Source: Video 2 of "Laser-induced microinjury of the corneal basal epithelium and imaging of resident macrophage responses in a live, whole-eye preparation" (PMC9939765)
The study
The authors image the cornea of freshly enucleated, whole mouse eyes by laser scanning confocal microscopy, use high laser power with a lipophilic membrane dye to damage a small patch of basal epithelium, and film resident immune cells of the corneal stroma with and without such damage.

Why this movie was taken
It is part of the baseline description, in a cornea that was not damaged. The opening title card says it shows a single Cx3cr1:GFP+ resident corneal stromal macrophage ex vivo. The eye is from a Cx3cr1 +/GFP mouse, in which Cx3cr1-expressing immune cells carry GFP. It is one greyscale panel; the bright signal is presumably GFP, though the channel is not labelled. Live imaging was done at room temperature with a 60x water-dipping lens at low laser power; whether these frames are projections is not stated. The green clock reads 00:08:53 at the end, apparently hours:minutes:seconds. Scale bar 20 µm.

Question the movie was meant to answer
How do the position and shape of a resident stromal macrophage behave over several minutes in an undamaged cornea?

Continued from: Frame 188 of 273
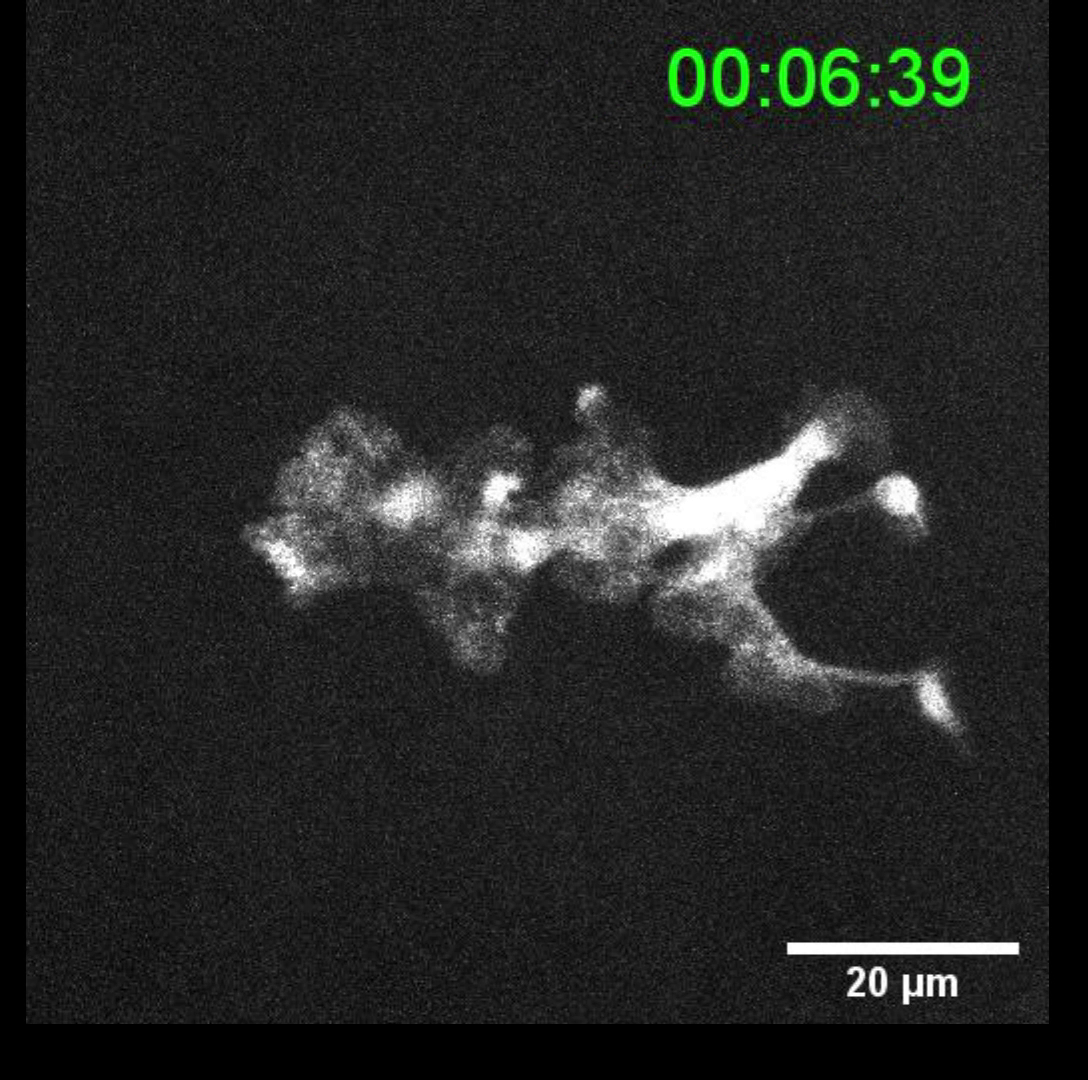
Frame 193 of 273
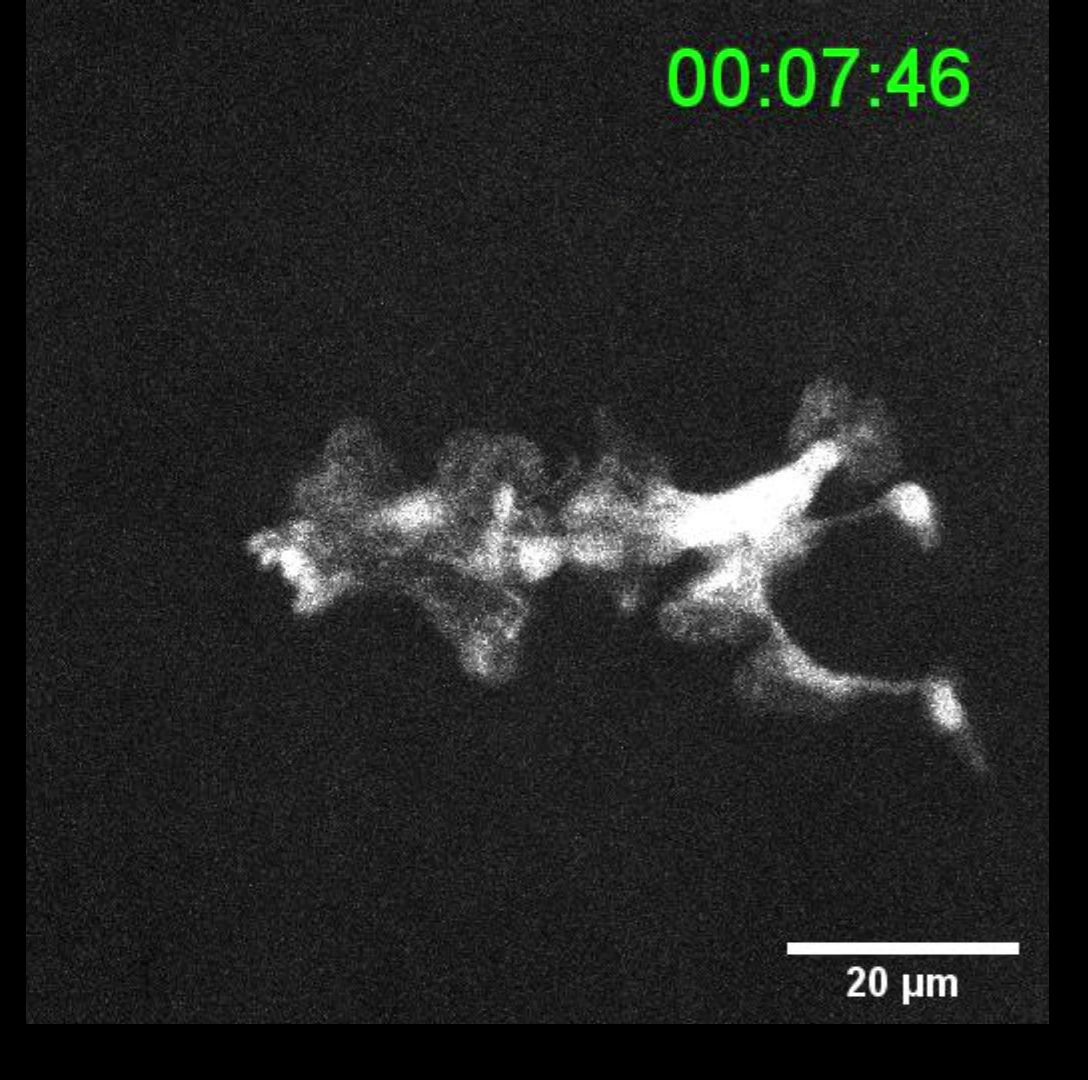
The macrophage redistributes its probing sheets again, and the knob test gives a mixed answer. In 67 seconds the bright knob disappears, but a faint spike still reaches nearly the same place relative to the soma, as a similar spike did when this lobe withdrew at 4:26. The gathered cytoplasm has therefore probably drained back, while a thin strand, perhaps a retraction fibre held by matrix, remains. On the opposite side of the cell, another sheet withdraws and leaves a small bright dot near its former edge, which fits the same idea, although a fresh filopodium could look like either remnant.

Elsewhere, the fan at the end of the soma regrows as two lobes and a middle lobe of the sheet-bearing side broadens, whereas the veils beside the long process separate. The far sheet narrows, but its tip advances again, making about 3 µm relative to the soma since 4:26, and its compact bright patch nearly doubles in area. Cytoplasm is probably piling up in a thickened or folded edge there. This is the one edge that keeps a direction while the others trade loss and gain.

The lower process tip extends its fine tail slightly, but the soma and slender necks keep their arrangement while shifting together by about 1-1.5 µm, so there is still no sign of migration.

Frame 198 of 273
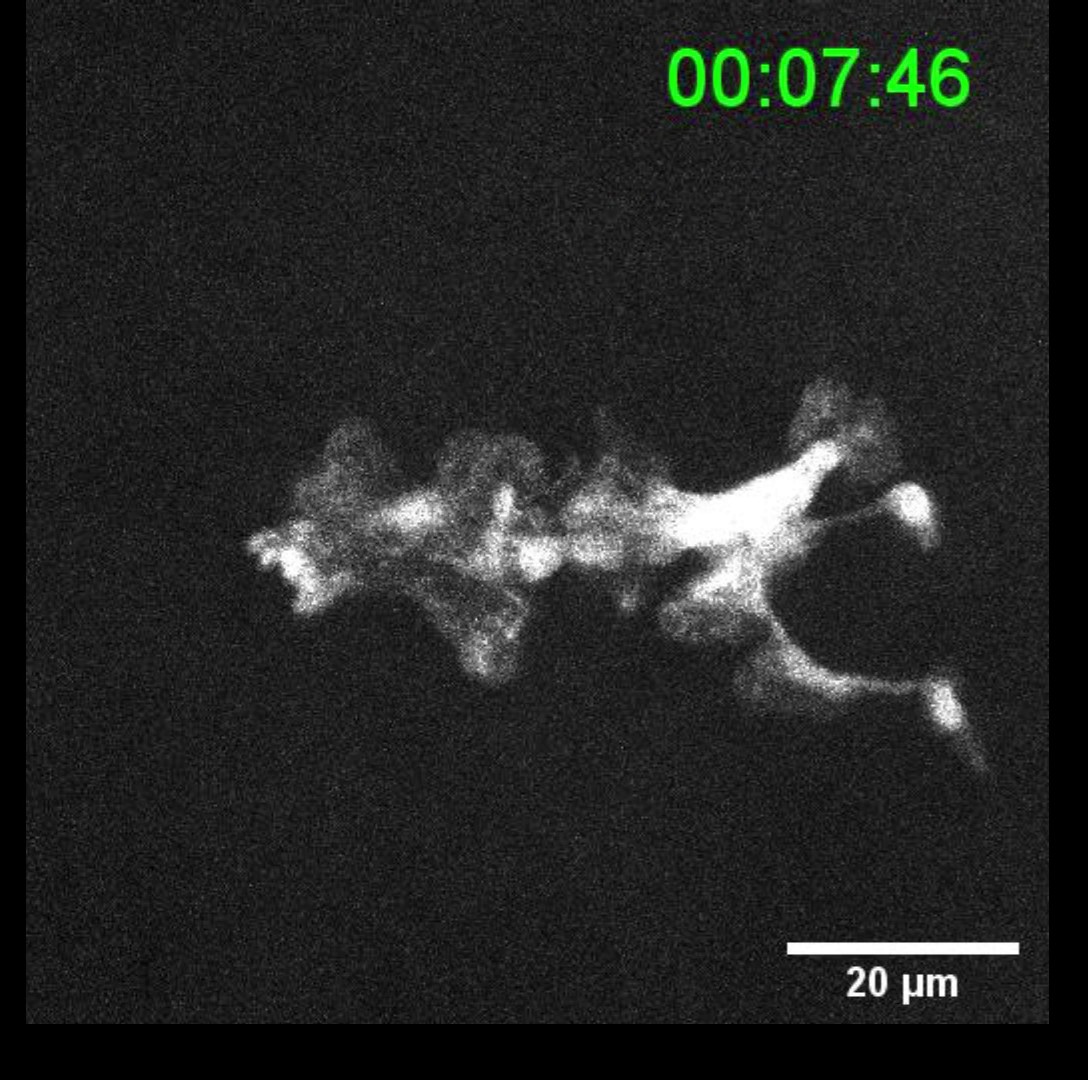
The macrophage shows no change because the clock stays at 7:46 and the same recorded time point is held on screen, so the faint spike and the small dot left by the retracted sheets have not yet been shown to persist.

The next time point can help identify them. A retraction fibre held by matrix should stay put relative to the soma, then either break and vanish or guide a new sheet back over the same ground. A fresh filopodium would more likely lengthen, swing sideways or withdraw. With about 67 seconds between recordings, though, either structure could come and go unseen, and GFP shows neither actin nor adhesions.

What stands so far is the pattern across the recorded time points: most sheets are lost and regained all around the cell, the far tip alone has advanced over several intervals, and the soma and slender processes keep their arrangement.

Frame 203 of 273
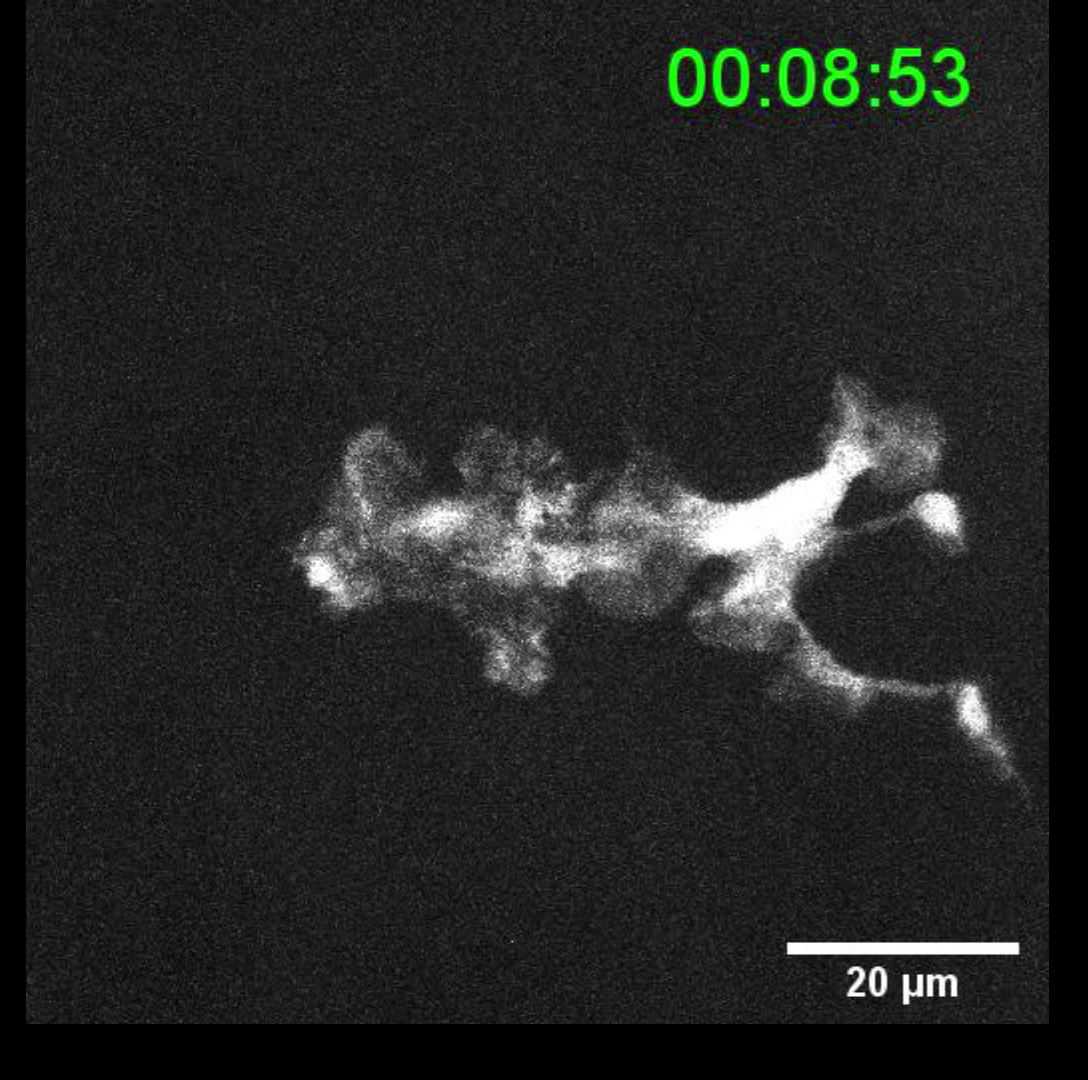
The macrophage spreads a new sheet over ground it had just given up. Where a small dot marked the withdrawn edge at 7:46, a smooth, dim veil now fans out about 9 µm wide beside the soma. This fits a matrix-held remnant guiding actin back over the same path, though the veil hides the dot, and a fresh protrusion could have arisen there by chance. On the opposite side, the spike is barely detectable, so its hold was probably temporary.

The far tip, which had been advancing, now draws back by nearly 2 µm relative to the soma, and its bright patch shrinks to about half, so its directed extension also ends. One lobe at the end of the soma narrows to a horn while its neighbour rounds out, the lower middle lobe narrows, and the veil along the long process shrinks. The fine tail beyond the lower tip lengthens by a little under 2 µm, so even the stable processes can probe from their ends.

Soma, clumps and both tips shift together by about 2.4 µm, the largest step so far, while the spacing between them changes by only about 0.2 µm. A crawling cell would be expected to deform more, so drift still fits best, but without a fixed stromal landmark slow crawling cannot be fully excluded.

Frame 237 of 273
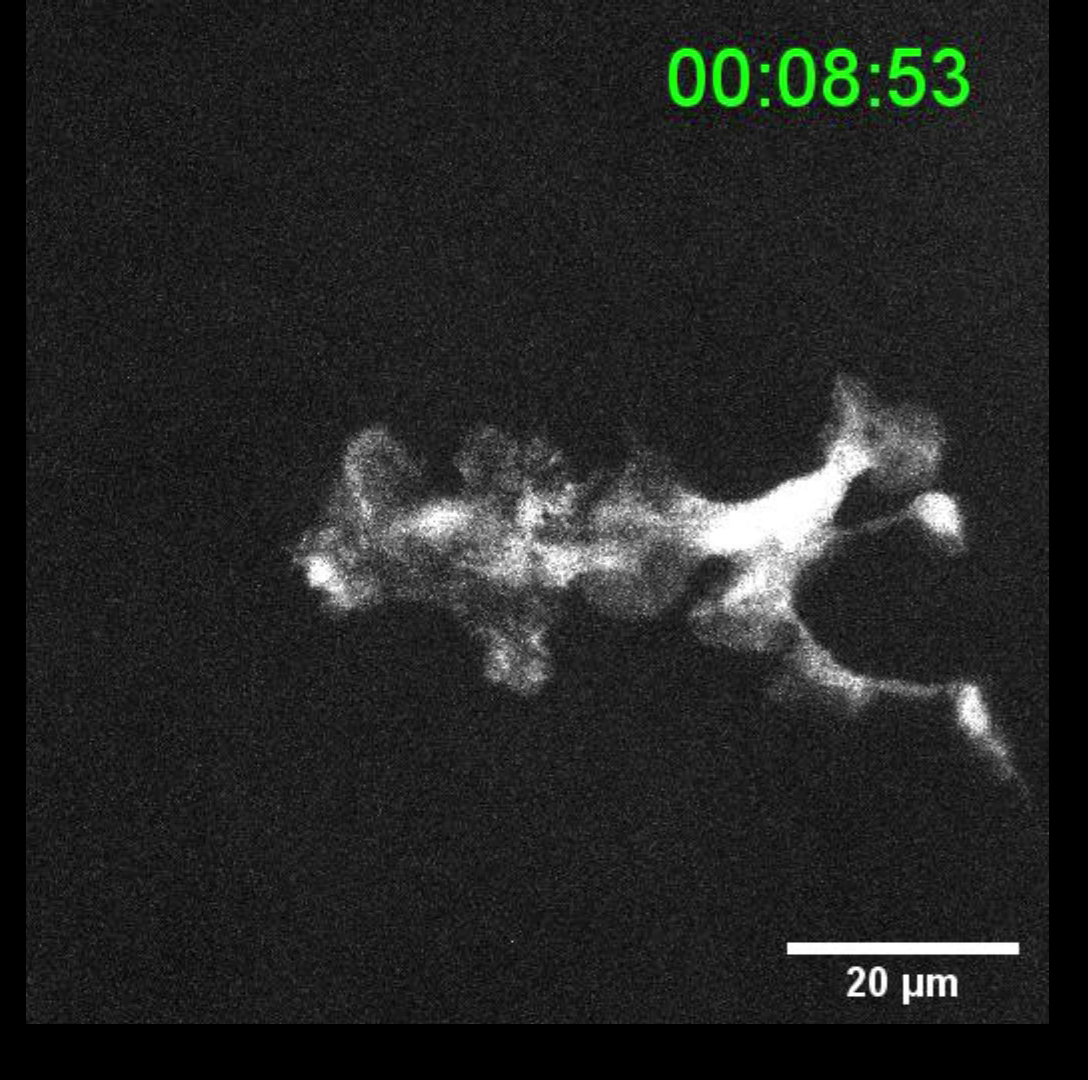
The macrophage shows no change because the clock stays at 8:53 and this last recorded time point is held on screen. It is therefore unknown whether the new veil beside the soma lasts or whether the lower process's tail keeps lengthening.

The record so far, nine time points about 67 seconds apart, gives a baseline for this one cell. Once the common shift is removed, roughly two thirds of its footprint is covered at every time point, and in each interval it gains and loses about a tenth of its area at the margins. The soma and slender processes keep their arrangement while individual lobes and veils turn over within a minute or two. Only the far tip advanced over several intervals, by about 3 µm, before drawing back. Such turnover probably lets the cell survey nearby matrix without giving up its place. A response to injury would then have to stand out as a directional bias, a longer sustained extension or soma displacement, because edge movement alone is already present here. Whether this activity is truly resting behaviour remains open, since enucleation could stimulate it and room temperature could slow it.

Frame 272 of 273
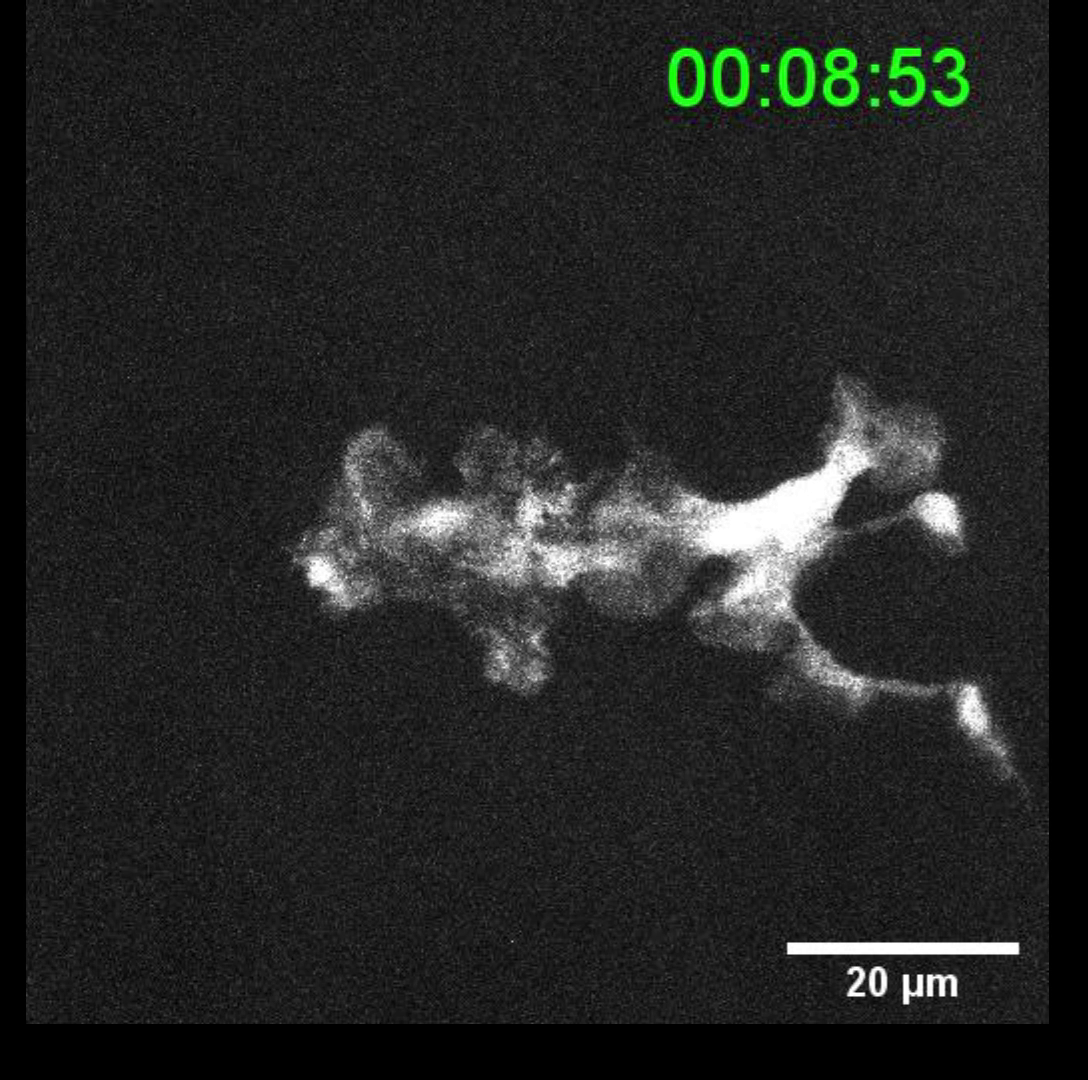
The macrophage shows no further change because the clock stays at 8:53 and the last recorded time point is held to the end of the movie. The fate of the new veil beside the soma and of the lengthening tail on the lower process therefore stays unknown.

The cell seems to combine a lasting spread body and slender processes with fast, local edge turnover, probably driven by actin. The sheet-bearing side as a whole lasts throughout and mainly reshapes at its margins.

For this one cell, the answer is a constantly changing outline around a stable internal arrangement. Its place in the image moves by about 9 µm from first to last time point, almost as a rigid unit, so drift of the eye is the likelier cause, but the movie alone cannot prove that the cell stayed put in the stroma. Nine minutes is too short to exclude slow migration over hours, and what the probing detects, whether matrix, nerves or soluble cues, is not visible here.

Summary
The macrophage seems to hold a lasting spread body in the stroma and sample around it with short-lived sheets, probably built by branched actin. It is already about 60 µm long at 0:00, with ruffled sheets on one side of the soma and slender, bulb-tipped processes on the other. By 2:13, small veils have swelled and withdrawn while the main branches persist. The two-horned lobe beside the soma shrinks to a faint spike at 4:26, regrows to about 8 µm by 5:33, and is reduced to a stalk and knob at 6:39. The knob is gone at 7:46, leaving a faint spike again. Between 4:26 and 7:46 the far sheet's tip advances about 3 µm relative to the soma and gathers bright cytoplasm, then draws back at 8:53. A small dot at another withdrawn edge at 7:46 is followed by a broad veil there at 8:53. Each interval replaces about a tenth of the footprint, while roughly two thirds is covered throughout. Cytoplasmic GFP shows this shape change, but not actin, adhesion or activation.

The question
Partly. Shape is the clearer answer: the general plan lasts, but individual lobes and veils change within one or two minutes (frames 143, 183, 198 and 272). Position is less certain. From 0:00 to 8:53 the soma, both swollen tips and a clump in the far sheet all move about 9 µm toward the branched side, and their distances from the soma change by less than about 0.5 µm. That near-rigid shift favours drift of the eye over crawling, but no fixed stromal landmark confirms it. The companion movie of undamaged cornea supports this reading: six stromal macrophages keep their places to within about 6 µm over 56 minutes while their outlines change. In the injury movies, the image fields had to be shifted to keep the tissue aligned. Stable arrangement is therefore shown; stationarity is likely but not proven. This is one cell over nine minutes ex vivo, possibly affected by enucleation and room temperature.

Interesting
1. *Sites may be reused.* The same lobe regrew over a spike, its knob later stood where a horn had been, and a veil spread over the dot. Adhesions could mark places for new protrusion; in spreading fibroblasts, filopodial adhesions mature only beside lamellipodia that cycle out and back (PMC4167701). The second spike was not refilled by 8:53. Confidence is low to moderate, with few events at 67-second sampling. Faster imaging with actin and adhesion reporters, compared with randomised edge positions, would test it.

2. *The far tip looks like an anchored rear, but probably is not.* From 4:26 to 7:46 it hardly moves in the image along the cell's long axis while the soma advances, then it draws in, as rear release would. Across that axis, however, it moves about 2.5 µm with the rest of the cell, which a tip fixed to a stationary matrix should not do. Local extension during drift is the simpler reading, with moderate confidence. Tracking collagen by second-harmonic imaging, or several neighbouring cells, would settle it.

3. *The two sides may do different jobs.* Sheets reshape broadly, whereas slender necks persist and one tail fluctuates between about 4 and 6 µm before reaching about 8 µm at the end. The asymmetry is clear in this cell; microtubule support or nerve contact is speculative. In the companion injury movies, some macrophages near the damage send long extensions into it over tens of minutes while their bodies stay behind, so a spread cell can direct one side without migrating. Microtubule and nerve labels, local tubulin disruption and more cells would test it.

